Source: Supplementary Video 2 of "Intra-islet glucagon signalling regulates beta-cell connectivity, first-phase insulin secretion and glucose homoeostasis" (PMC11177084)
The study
The authors delete the glucagon receptor (GCGR) selectively in mouse β-cells (Gcgr fl/fl crossed with Ins1-Cre), and examine glucose handling, insulin secretion and β-cell calcium activity in isolated islets and in islets transplanted into the eye.

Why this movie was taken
It is the knockout half of a pair; Video 1 shows a control islet with the receptor intact. One isolated islet, labelled GCGRβ-cell-/-, is imaged in vitro on a perifusion stage at 10 mM glucose; in the full protocol 3 mM glucose comes first. Only β-cells express the calcium indicator GCaMP6f, shown in grey (brighter when intracellular calcium rises). Single panel; spinning disk microscope, 10x objective, recorded at 0.8 Hz according to the methods. The printed clock is MM:SS and runs from 00:00 to 05:45. Scale bar 25 µm. The video was edited for visualisation. The caption does not say when 10 mM glucose began relative to the clock.

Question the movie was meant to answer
At 10 mM glucose, where and when does β-cell calcium change across this islet, and how are the changes in different regions related in time?

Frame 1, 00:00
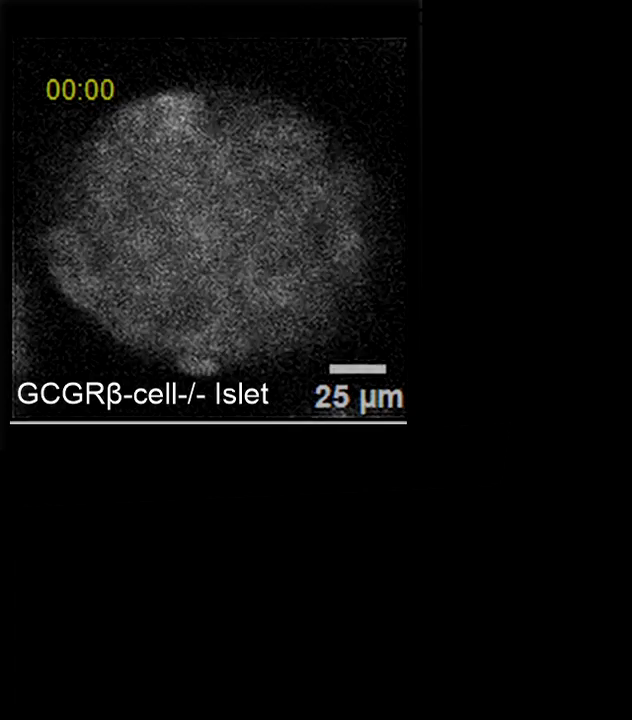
This islet, roughly 140 µm across, is a ball of electrically coupled β-cells, with α- and δ-cells among them that carry no indicator and stay dark. In mouse β-cells, glucose metabolism raises ATP/ADP, closes K-ATP channels and depolarises the membrane. Voltage-gated calcium channels then open, and the calcium entry triggers insulin release. Connexin-36 gap junctions pass the depolarisation between neighbours, so in normal islets calcium rises tend to spread as waves or near-synchronous pulses. Glucagon from α-cells acts on β-cell GCGR, and also on the GLP-1 receptor, to raise cAMP, which amplifies secretion and can enhance calcium activity. Here the β-cells lack GCGR, so the test is how well they activate and coordinate at 10 mM glucose without that input.

At the clock's start most β-cells appear to be at low calcium: GCaMP6f is dim and fairly even through the islet, with no sharply bright cell or wavefront. A patch at one margin and a small cluster at the opposite margin are modestly brighter. They may hold slightly higher calcium, or simply more indicator or better focus; one frame cannot separate these. Nor can it distinguish cells not yet responding to glucose from cells resting between oscillations.

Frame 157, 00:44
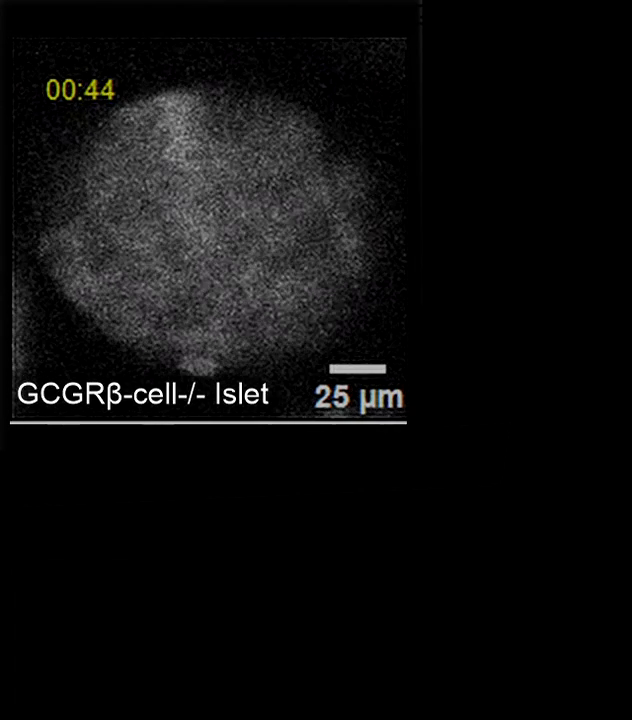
Most β-cells stay at low calcium for these 44 seconds: GCaMP6f remains dim across the islet, with no wave or shared pulse. The one change that lasts is small and local. The brighter patch at one margin extends a few cell widths inward by about 00:37 and is still extended at 00:44. A few coupled β-cells beneath it may be starting to depolarise and admit calcium, but the rise is weak, and a slight focus shift could look similar. If it is a calcium rise, it has not recruited the rest of the islet.

The small cluster at the opposite margin barely changes, which favours a standing difference in indicator, focus or resting calcium over a pulse. In normal mouse islets, slow oscillations can leave minutes between calcium rises, and the first response to raised glucose also takes minutes. This quiet therefore fits either a rest phase or a response yet to begin, and cannot yet be attributed to GCGR loss.

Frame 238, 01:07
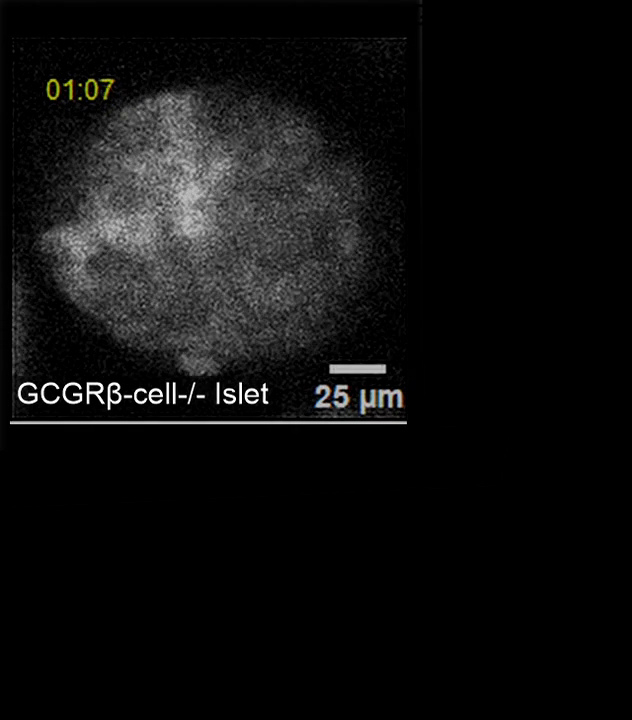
A sector of β-cells is now raising its calcium, while the rest of the islet stays near rest. GCaMP6f activity creeps inward from beneath the early margin patch, where it began at about 00:33, and reaches the core's far end by about 00:49: some 30 µm in 15-17 s, or roughly 2 µm/s. The core cells then brighten further until 01:07. A second group at a neighbouring margin and a small cluster on the core's shoulder begin to rise at about 00:48-00:51, the second group before any visible link to the first. The cells between the two groups brighten later, and by 01:07 they nearly join. This regional growth makes the focus shift raised earlier unlikely.

Probably the cells nearest threshold depolarise first and gap-junction current recruits their neighbours. The second group could be an independent start or connected outside the focal plane. In normal mouse islet slices, established calcium waves travel at a median of about 90 µm/s (PMC3855743); this spread is far slower and incomplete, with over half the islet still dim. Weak coupling, low excitability or cells reaching threshold one by one could explain that, as could a first glucose response still building, so GCGR loss cannot be singled out.

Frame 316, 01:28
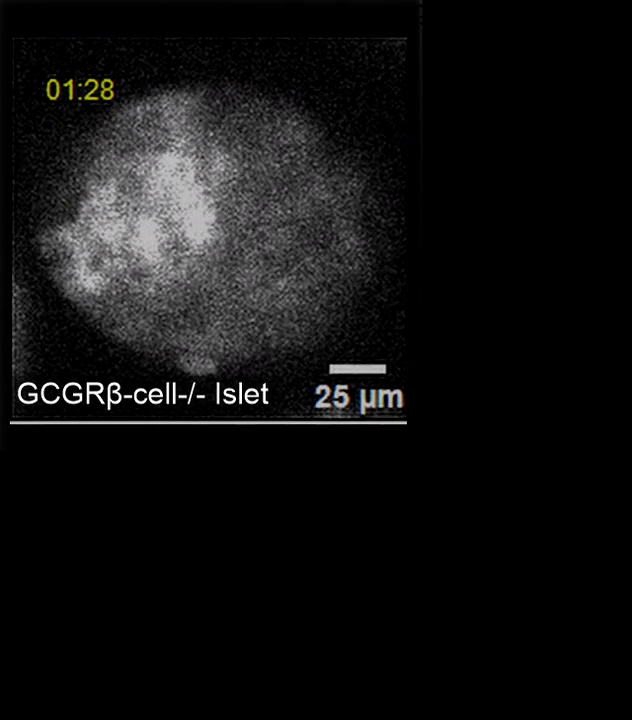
The active β-cells are now raising their calcium further instead of recruiting the rest of the islet. Between 01:07 and 01:28 the core cells and the group between them and the margin brighten together, most clearly from about 01:18, until GCaMP6f reaches the display's ceiling and hides their true peak. A few cells nearer the margin also rise, but the edge facing the quiet half hardly advances beyond the core. The early margin patch does not share this rise and stays level, so the strongest activity now lies deeper.

GCaMP6f responds in well under a second, so a climb lasting some 20 s probably reflects calcium building up through sustained or increasingly frequent electrical activity, unless editing smoothed it. The stalled edge fits resting neighbours, with more K-ATP channels open, draining depolarising current through gap junctions, or weak coupling there. The narrow dim gap between the two brightest groups could hold unlabelled cells or less active β-cells.

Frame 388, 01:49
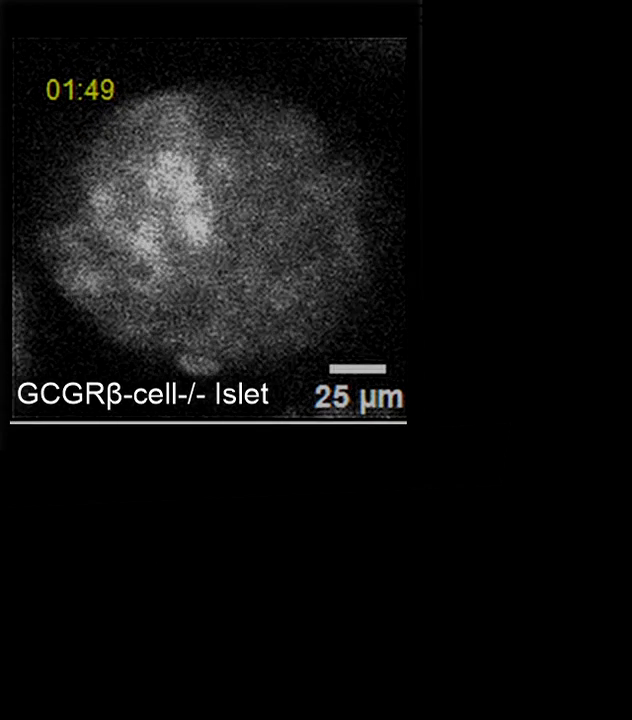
The active β-cells have passed their calcium peak and are beginning to return toward rest, without having recruited the other half of the islet. The sector holds high calcium until about 01:36. The second group, at the margin, then fades first: it is clearly weaker by 01:42, while the core still reaches the display's ceiling. The core follows between 01:45 and 01:49, though it remains the brightest region. Saturation could hide an earlier fall in the core, so the exact lag is uncertain. A brief dip at 01:38 affects quiet tissue as well, so it is display flicker and not a change in firing.

As calcium channel activity wanes, pumps probably clear calcium into the ER and out of the cells. In other mouse islets, reopening of K-ATP channels helps end such active phases. A rise and partial fall over about a minute favours a regional slow oscillation, although a transient first response remains possible. The quiet half stays dim throughout, so the sector's sustained activity was not enough to recruit it.

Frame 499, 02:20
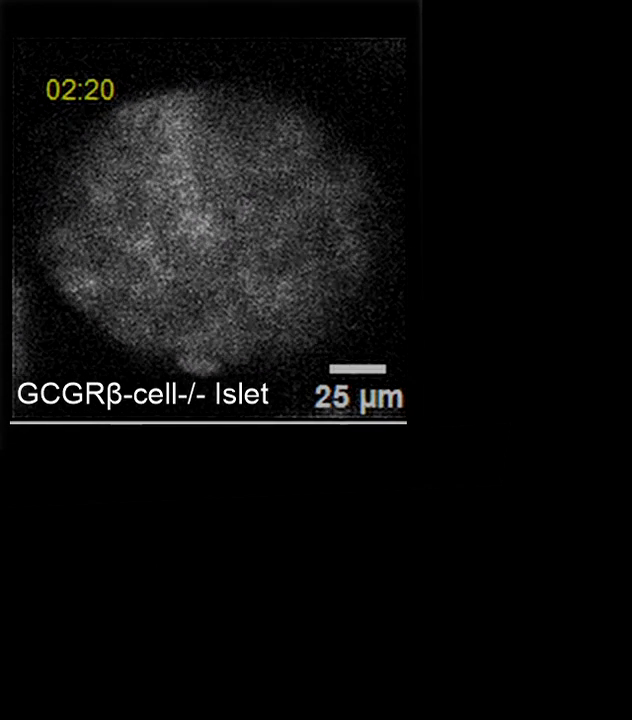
The active β-cells have now nearly returned to resting calcium, ending a regional rise that lasted about 80-90 s. The core's flank toward the second group dims first, leaving by 01:58-02:03 a narrow band along the border with the quiet half. That band fades by about 02:09, and its deepest end is the last clear remnant at 02:14-02:20. The second group has only faint spots left, while the early margin patch changes little.

GCaMP6f releases calcium much faster than this, so the slow fall probably reflects waning electrical activity, perhaps prolonged by calcium leaking from the ER. Bleaching is unlikely, because the quiet half does not dim alongside.

If resting neighbours were strongly draining current, the border cells should probably have failed early. Their persistence tilts the stalled edge toward weak coupling there, although highly excitable border cells could also resist the drain. The shutdown is staggered and the other half still stays quiet; only a second rise would establish an oscillation.

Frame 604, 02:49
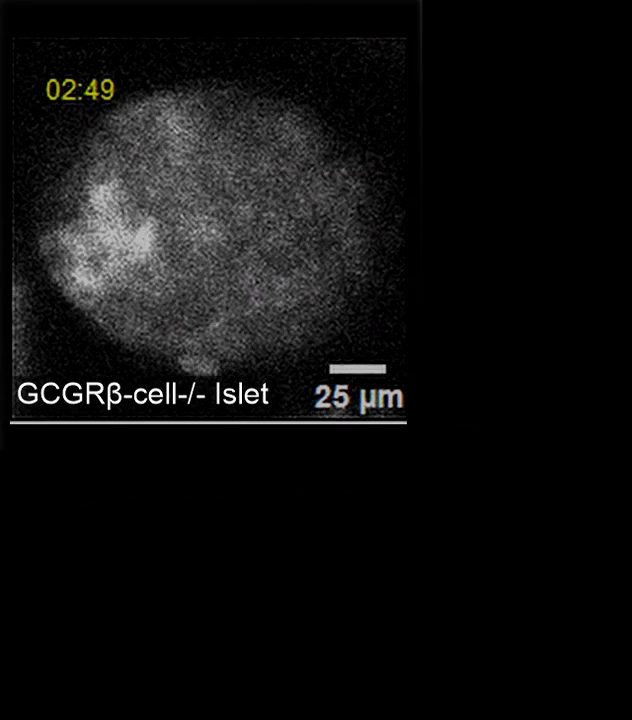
The second group of β-cells now starts another calcium rise without the core or the early margin patch. After the last core remnant fades, the whole islet is near rest by 02:33. By 02:39 GCaMP6f rises in the second group's innermost cells and more weakly at its margin. These spots brighten and join by 02:49, with the inner cells at the display's ceiling. They already stood out faintly at rest, so which cells led is uncertain.

This group first rose at about 00:48-00:51, so its repeat after roughly 110 s makes a regional slow oscillation more likely than a single first-glucose response. Starting while the core is quiet also favours its own pacemaker, although input from outside the focal plane remains possible.

The group shut down before the core, so it has probably recovered excitability sooner, as K-ATP channels closed again. The core may still be refractory, or coupling may be too weak to recruit it. Regions that overlapped before are now out of step; attributing that to GCGR loss needs the control.

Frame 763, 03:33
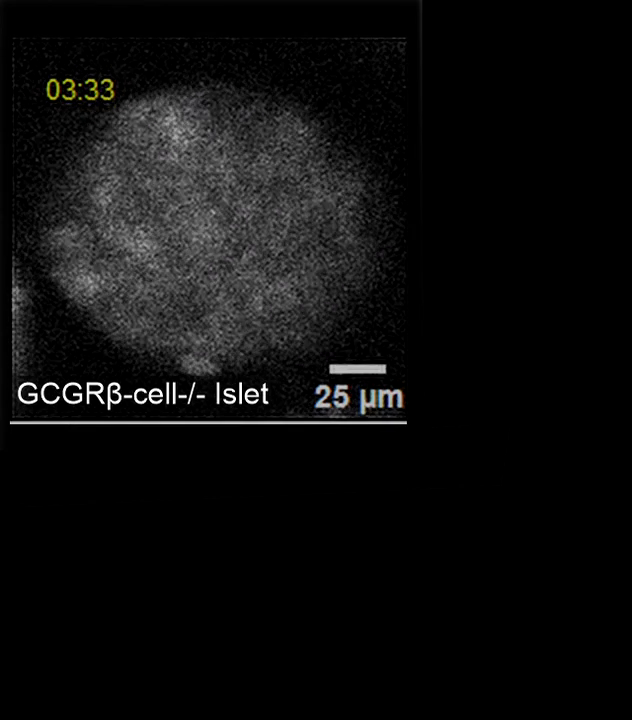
The second group of β-cells completes its calcium pulse alone, and the islet is again near rest. Its cells reach high calcium by about 02:56 and hold it until at least 03:10. The inner, upper and marginal cells then all drop sharply by 03:19 and fade to faint spots by 03:33. The neighbouring core and the far half show no pulse.

Such a shared plateau and shutdown suggests that gap junctions still coordinate β-cells within this group, so the failure to spread is unlikely to reflect a general loss of coupling. More probably the core was still refractory, with K-ATP channels open, or the link between the regions is weak. A dim spot enclosed by active cells could be an unlabelled α- or δ-cell or a silent β-cell.

This active phase lasted roughly 35-40 s in the innermost cells, against about 55 s before, so the regional oscillator repeats but varies. The early margin patch stays level throughout, so it neither drives nor joins this pulse.

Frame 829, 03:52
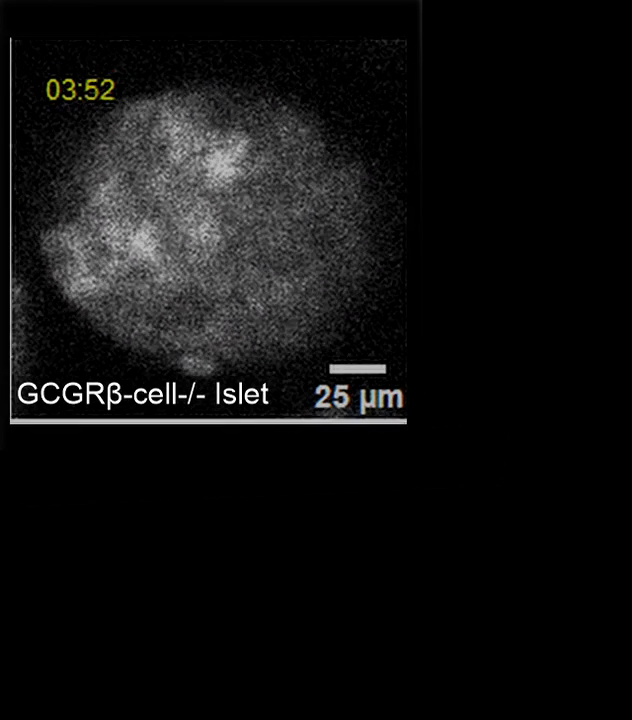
The islet's β-cells begin another calcium rise, this time in both previously active regions within about 10 s. A small cluster inward of the early margin patch, on the core's shoulder, leads: its GCaMP6f signal is faint at 03:39-03:43, distinct by 03:46 and strong by 03:49. It rose only moderately in the first pulse, and the margin patch itself still does not change. The second group's inner cells and, more weakly, the deepest core cells follow together at 03:49, and the second group's marginal cells have joined by 03:52.

The leading cluster and the second group lie roughly 50 µm apart, and the tissue between them does not brighten in sequence. This argues against a simple wave through this plane; separate pacemakers reaching threshold close together, or a link outside focus, are likelier. The second group fires about 70 s after its last onset, against 110 s before, so its rhythm is irregular, or its neighbours may have advanced it. The far half remains quiet, so the closer timing is not islet-wide coordination.

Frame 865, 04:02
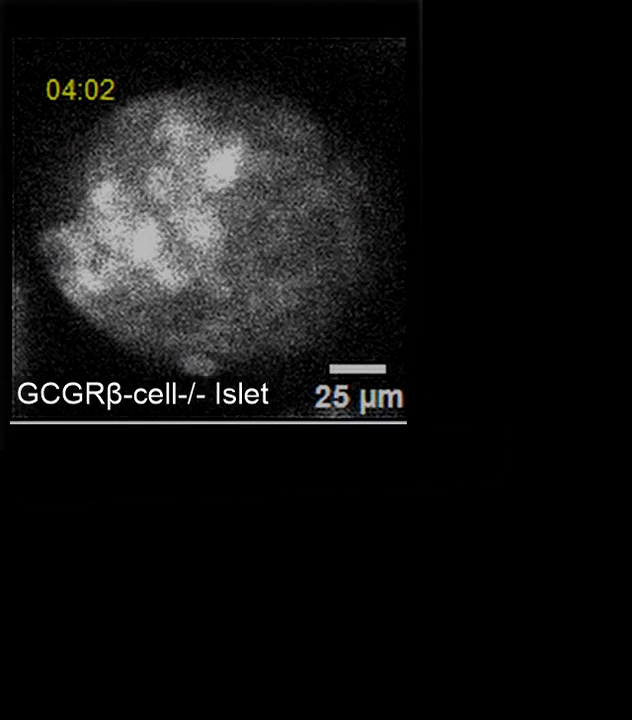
The active β-cells are now raising their calcium together, and the core has rejoined the second group. GCaMP6f climbs steadily in place from 03:52 to 04:02: the leading cluster and the second group's inner cells reach the display's ceiling, its upper cells strengthen clearly by about 03:58, and the deep core brightens more modestly. No front sweeps between them. A small patch between the leading cluster and the second group is already rising by about 03:52, some 10 s after the leading cluster but only a second or two after the second group, so it joins the general rise and did not visibly relay a start signal in this plane.

The core stayed silent through the second group's last pulse but joins this one, which favours temporary refractoriness over a permanently missing link. Probably its K-ATP channels have closed enough for intrinsic drive or gap-junction current to reach threshold. The core has thus fired twice while the second group fired three times. The far half still stays quiet, so recruitment again stops at its border, as in the first rise.

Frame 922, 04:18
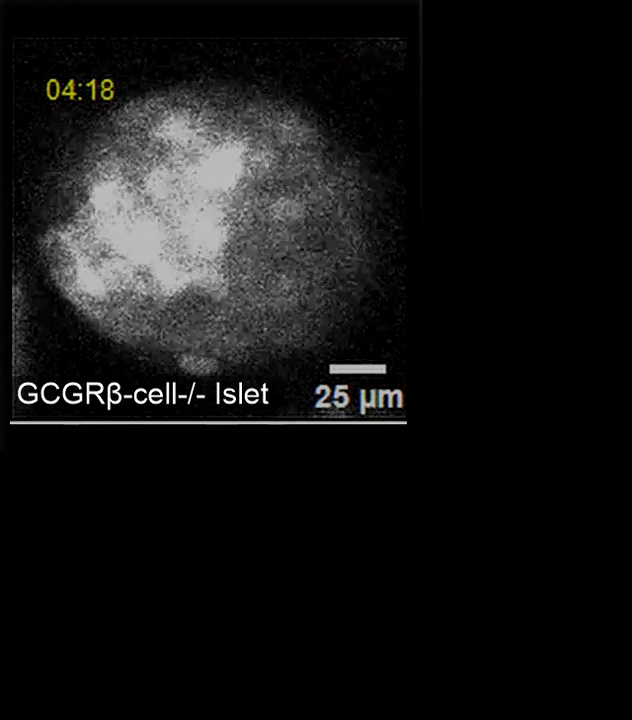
The active β-cells now fill in the sector between their separate clusters, making this rise broader than the first: about 6,100 µm² of the plane is clearly above rest by 04:17, against about 3,600 µm² at the first peak. From 04:02 to about 04:09 the climb is gradual. By 04:13 the core and the second group have brightened strongly, and by 04:15-04:18 the tissue linking the core to the leading cluster is high too. So is a flank beside the second group and deep core that barely rose the first time. The starting clusters stay highest, so cells between them were probably recruited more slowly, by gap-junction current added to their own glucose drive, although glare from saturated neighbours exaggerates the merging. The dim gap between the core and the second group narrows, favouring slower β-cells there over a solid block of unlabelled cells.

The border largely holds along some 55-60 µm even with strongly active cells all along it, which suggests weak coupling or less excitable β-cells across it. It is not absolute: by about 04:17 a faint patch roughly 20 µm beyond the core begins to rise. The second group has not yet shut down, about 30 s after onset.

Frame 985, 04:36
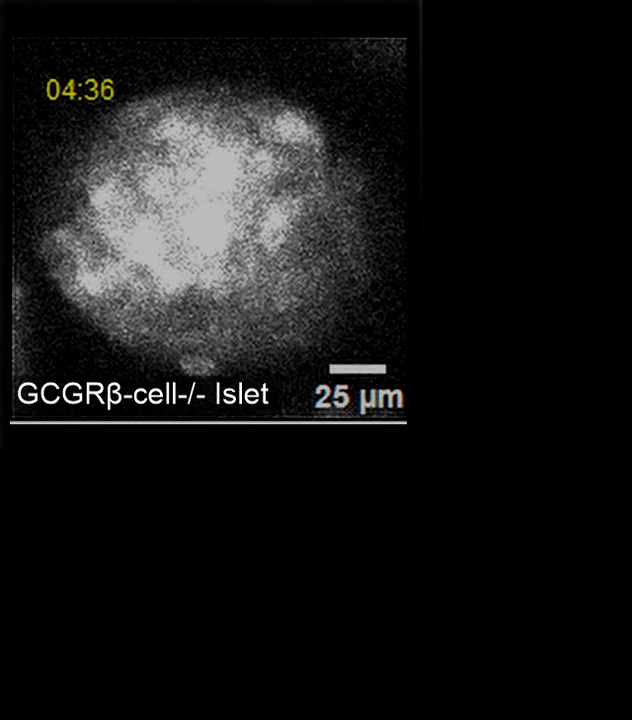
Β-cells in the previously quiet half are now clearly raising their calcium, so recruitment has crossed the border. The patch roughly 20-25 µm beyond the core, faint since about 04:17, strengthens; a spot beside the leading cluster brightens, and from about 04:26 a group at the far half's margin joins. The patch and the marginal group are distinct by 04:33 and brighter by 04:36. Missing indicator or inability to respond is therefore excluded for these cells.

They follow the leading cluster by about 30-40 s and rise as patches with dimmer tissue between, rather than as an advancing front. Sustained current from the now broad, saturated core probably helped slower cells reach threshold, though their own delayed glucose drive could coincide. The second group's marginal cells, and slightly its upper cells, dip from about 04:32 while the core stays high, so regions overlap but are not in step. The rest of the far half is still quiet.

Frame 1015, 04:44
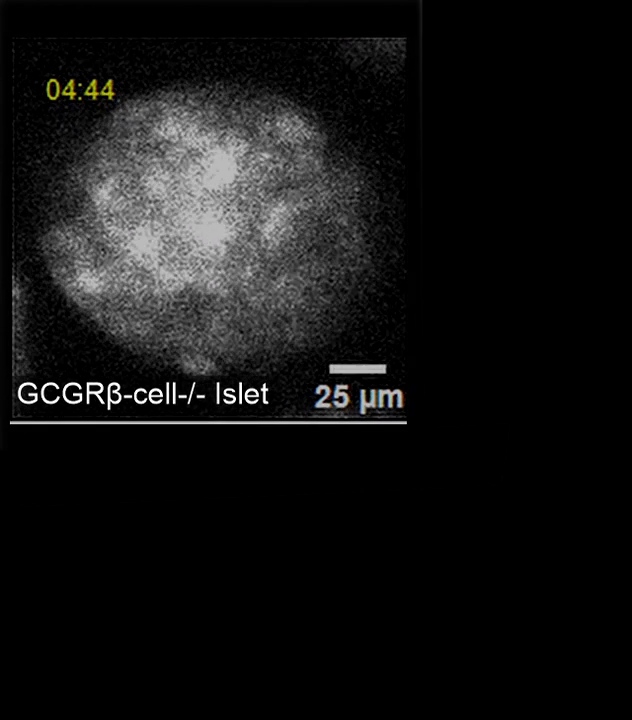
Active β-cells in both halves are now leaving their calcium plateau almost together. GCaMP6f stays high until about 04:38, then falls from 04:39 in the second group, the tissue between clusters and the far half's newly recruited groups. By 04:44 the clearest remnants are the leading cluster, the core and the second group's inner cells. Those brightest cells may already have been falling unseen above the display's ceiling. The second group's upper and marginal cells are high again at 04:37-04:38, so the early dimming I reported at 04:36 was not the start of shutdown.

Onsets were spread over about 40 s, but the late recruits weaken after only 10-20 s of clear activity. Probably they depended on gap-junction current from the sector and lost support as its electrical activity waned; a short intrinsic pulse could look similar. Termination is thus better coordinated than initiation, so some functional coupling probably persists without β-cell GCGR. Much of the far half never visibly joined.

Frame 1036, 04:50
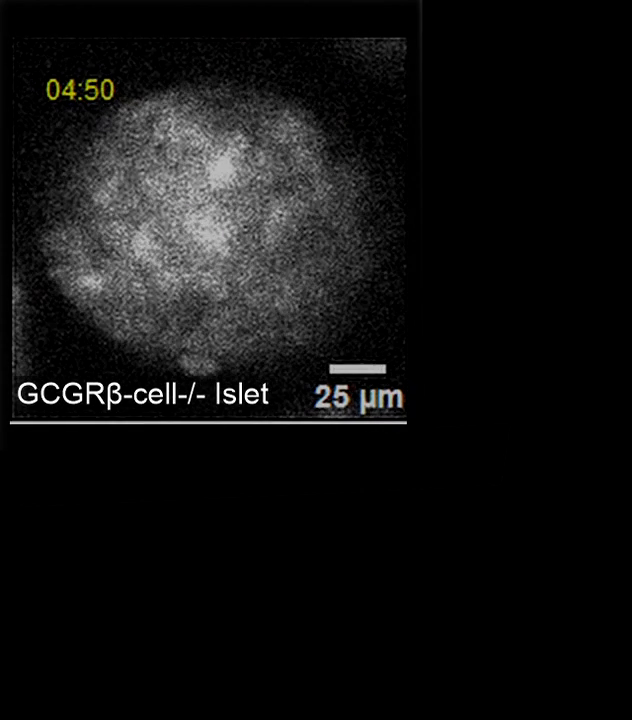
The β-cells continue their shared return toward resting calcium, with the leading cluster now the last strong holdout. By 04:50 the far half's recruited groups and the tissue between clusters have lost roughly half or more of their rise but are not yet at rest. The core and the second group's inner cells weaken in place, the core dropping below the display's ceiling by about 04:49-04:50. The leading cluster shrinks but still reaches that ceiling, more than 60 s after it became distinct at 03:46. No front of shutdown crosses the islet.

First on and last off fits cells with the strongest intrinsic drive, probably those whose K-ATP channels stay closed longest. However, if it peaked higher above the ceiling, it would also stay bright longer during an equally timed decline, so its electrical activity need not have outlasted the core's. In the first rise the last remnant was the core's border band instead, so the order of shutdown is not fixed between cycles.

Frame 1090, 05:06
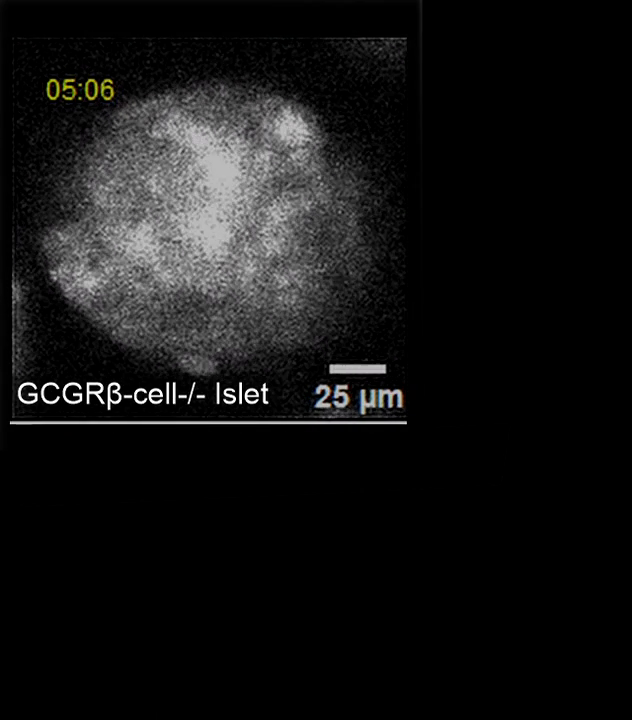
Β-cells across both halves of the islet now raise their calcium again within about 2 s, the most abrupt shared onset so far. Until 05:02 the shutdown continues: the second group fades close to rest, while the leading cluster and the deepest core stay clearly raised. At 05:03 GCaMP6f jumps in the leading cluster's surroundings, the core, the far half's marginal group and the patch beyond the core. The second group's inner and marginal cells, and deeper far-half cells, follow about 1 s later, and all are high by 05:06. A standing bright cluster at the opposite margin does not change, so this is not a global brightness change.

The leading cluster and deep core, never fully at rest, probably reignited neighbours through gap junctions. The lag gives this onset a direction, from the core and far half toward the second group. If the leading cluster was the source, the signal crossed nearly 80 µm in one or two camera frames, some tens of µm/s, within the range of waves in normal mouse islet slices (median about 90 µm/s, PMC3855743); the order inside the first region is unresolved. My contrast between coordinated shutdown and staggered onset therefore no longer holds in general. Cells only about 20 s past their last activity probably sat near threshold, so coupling that earlier failed now suffices without β-cell GCGR. Parts of the far half still do not join.

